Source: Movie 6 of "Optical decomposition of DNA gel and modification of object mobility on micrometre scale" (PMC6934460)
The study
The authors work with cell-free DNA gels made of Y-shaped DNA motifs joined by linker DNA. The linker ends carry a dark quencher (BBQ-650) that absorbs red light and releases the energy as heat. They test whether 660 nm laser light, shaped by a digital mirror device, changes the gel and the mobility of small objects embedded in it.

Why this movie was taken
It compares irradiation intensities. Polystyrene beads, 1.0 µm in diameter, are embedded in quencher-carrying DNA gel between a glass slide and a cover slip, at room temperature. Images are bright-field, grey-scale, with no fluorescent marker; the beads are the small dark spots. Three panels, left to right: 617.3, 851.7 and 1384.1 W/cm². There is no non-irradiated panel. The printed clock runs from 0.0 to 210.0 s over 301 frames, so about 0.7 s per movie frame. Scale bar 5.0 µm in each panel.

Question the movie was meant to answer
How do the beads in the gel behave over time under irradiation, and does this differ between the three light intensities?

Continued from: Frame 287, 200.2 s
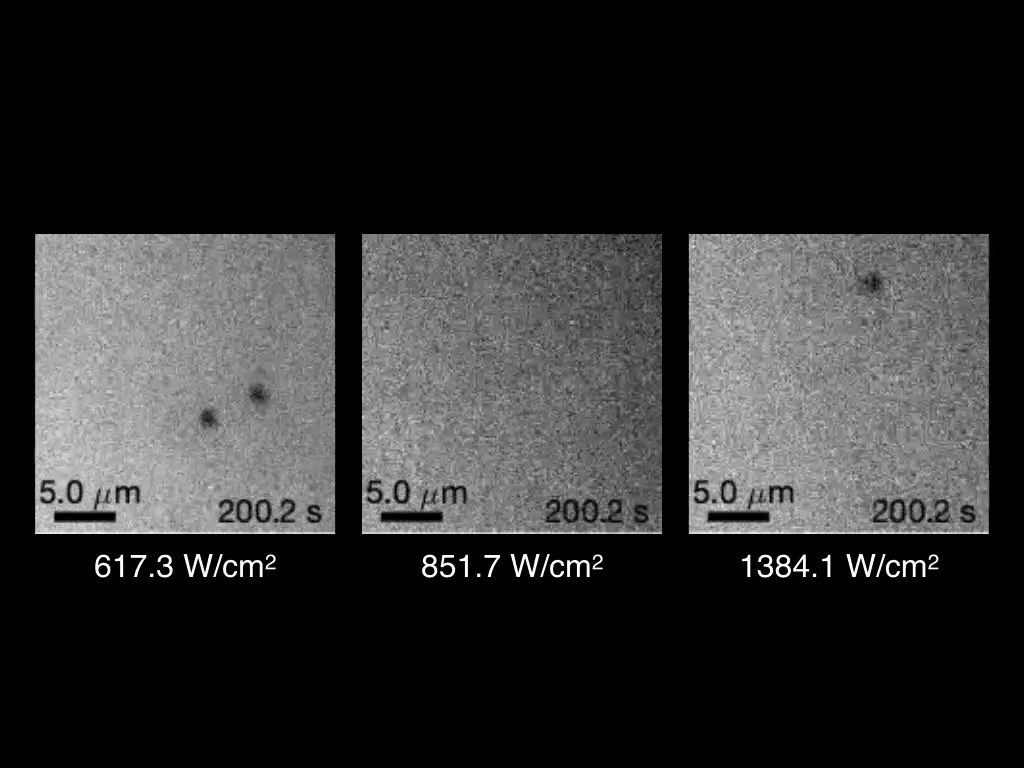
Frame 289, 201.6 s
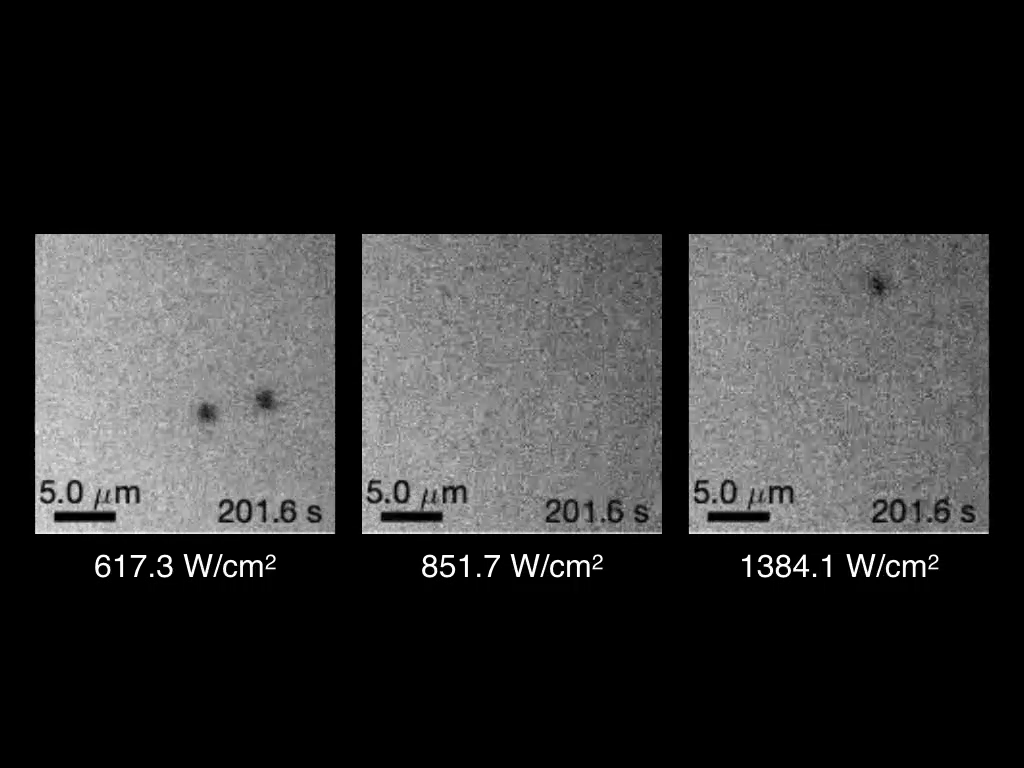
At 617.3 W/cm² the DNA network still lets its beads move independently, and the approach I noted at 200.2 s has now reversed. The spacing widens from about 4.4 to 5.2 µm in the first 0.7 s, then eases back to about 4.9 µm. The upper bead makes nearly all of that change, stepping about 0.8 µm away sideways and then about 0.6 µm at a right angle, while the lower nets about 0.4 µm. Rebound after such a close approach weakens sustained inward flow or attraction as its cause and favours diffusion through junctions that open and re-pair.

At 1384.1 W/cm² the bead barely moves, then steps about 0.7 µm, netting 0.5 µm. All three net shifts fall below a free bead's typical 1.6 µm, consistent with a viscous liquid, but two steps cannot refine the mobility estimates or rank the intensities. The 851.7 W/cm² gel still has no bead to report on it.

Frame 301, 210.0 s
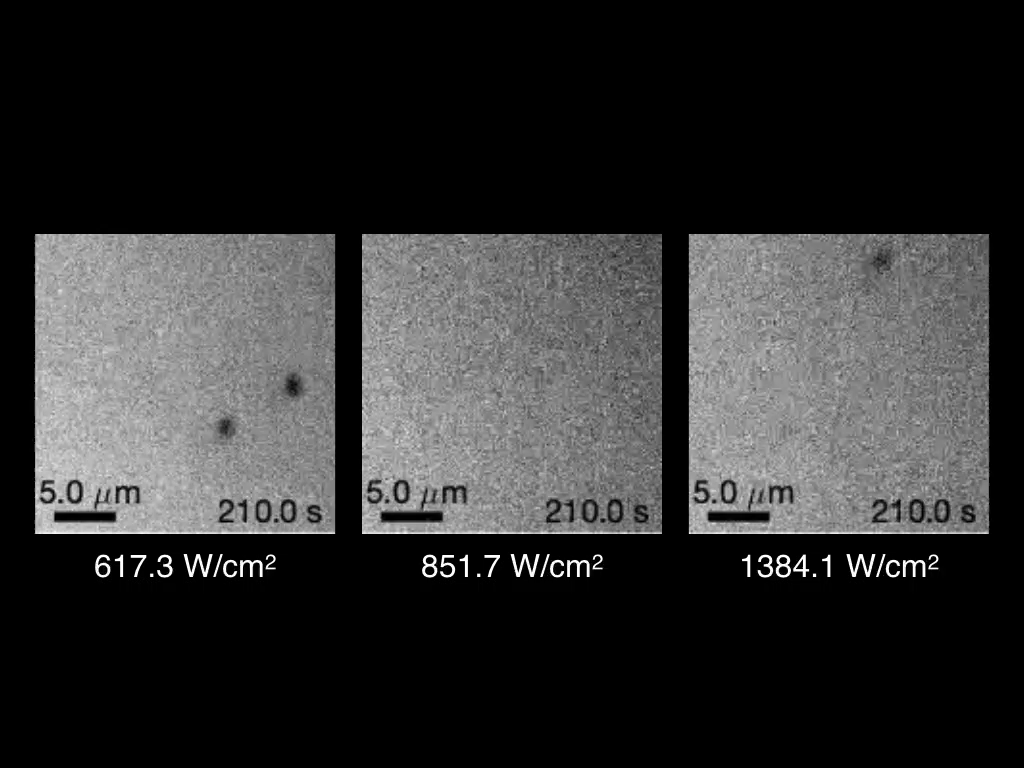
The movie ends with the DNA network still fluid at 617.3 and 1384.1 W/cm², so junctions probably keep opening and re-pairing. At 617.3 W/cm² the beads move about 2 and 2.5 µm. They share a sideways component of roughly 1.5 µm, which could be flow, drift or chance, but diverge at right angles to it. Their spacing grows from about 4.9 to 6.5 µm, further weakening attraction or sustained inward flow. At 1384.1 W/cm² the bead reverses sideways more than once, nets about 2 µm and fades, probably moving in depth. A free bead would typically wander nearly 4 µm.

These steps suggest mobility roughly eight to ten times below water at 617.3 and three times at 1384.1 W/cm², but the values have fluctuated too much to rank.

Overall, caged beads became mobile after a delay, and random wandering came earliest at the strongest light. The lost 851.7 W/cm² bead moved mainly by directed creep, whose cause stays open. The movie itself has no non-irradiated panel; a companion recording without irradiation shows two beads that stay caged for 210 s, drifting together by only about 1 µm, which supports light as the cause of the softening.

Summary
The DNA network is held together by base-paired Y-linker junctions, and the quencher should heat those junctions under 660 nm light. For about 33 s it held all four beads, with net shifts of about 0.7 µm or less, although at 617.3 W/cm² a fragment on the lower bead disappeared at about 23.8 s. At 851.7 W/cm² the bead crept one way from the first tens of seconds, clearly so by 49.0 s, and sped up from about 0.015 to 0.1 µm/s by about 110 s with hardly any random scatter. At 1384.1 W/cm² the bead changed to large, reversing moves from about 45–50 s. At 617.3 W/cm² the two beads moved independently by 114.1 s and wandered freely from about 118 s. The network there changed from caging the beads to behaving like a viscous liquid. Junctions probably opened and re-paired fast enough to let it rearrange, but opening was not seen directly. Rough mobilities at 617.3 and 1384.1 W/cm² were then three to fifteen times below water and fluctuated; at 851.7 W/cm² random motion stayed some fifty times or more below water until about 157 s. By 210.0 s the 617.3 W/cm² beads lay about 5 and 6 µm from their starts and the 1384.1 W/cm² bead about 9 µm. The 851.7 W/cm² bead crossed the edge of view at 179.9 s.

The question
The movie answers it partly. Beads go from caged to mobile at every intensity: compare 0.0 and 33.6 s with 140.7, 170.1 and 210.0 s. Random wandering begins earlier at 1384.1 W/cm² (about 45–50 s) than at 617.3 W/cm² (about 118 s), suggesting that stronger light softens the gel sooner. The order is not simple, however: the 851.7 W/cm² bead wandered least and latest while creeping in one direction, and once mobile the beads at the weakest and strongest light look alike. With one or two beads per intensity, the trend could reflect local gel differences. The movie has no non-irradiated panel, but the study's Movie 5 shows the 617.3 W/cm² recording beside two non-irradiated beads. These keep their spacing within about half a micrometre for 210 s and only drift together by about 1 µm, which supports light as the cause. In other Y-linker DNA gels, heating past the junctions' melting range likewise turns a caging gel into a liquid, nearly as thin as water once fully melted (PMC12687723).

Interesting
1. Yielding lags by tens of seconds, although heat crosses micrometres in milliseconds. Slow network rearrangement, gradual warming of the whole sample or cumulative light damage could explain this. The lag is fairly certain only if the laser was on from 0.0 s, which is unmarked; in companion recordings letter-shaped patterns, probably projected light, also emerge only over tens of seconds. Pulsing the laser while measuring temperature, then watching whether beads are recaged in the dark, would separate reversible melting from damage.

2. The 851.7 W/cm² bead travels about 12 µm by 170.1 s, mostly one way and increasingly fast. Softened gel may flow, or thermophoresis may push the bead. Drift in the non-irradiated recording is only about 0.01 µm/s, which argues against stage drift of that size, but confidence stays low to moderate with one bead. Many beads tracked against markers fixed to the glass, with the illuminated pattern moved, would test this.

3. Mobility fluctuates, with lulls and runs, and the 617.3 W/cm² beads often move differently. The network may soften unevenly, leaving stiff clusters; confidence is low to moderate, because few steps or changing distance from the glass could mimic it. Three-dimensional tracking of many beads, compared with a uniform viscous liquid, would show whether the variation exceeds chance.

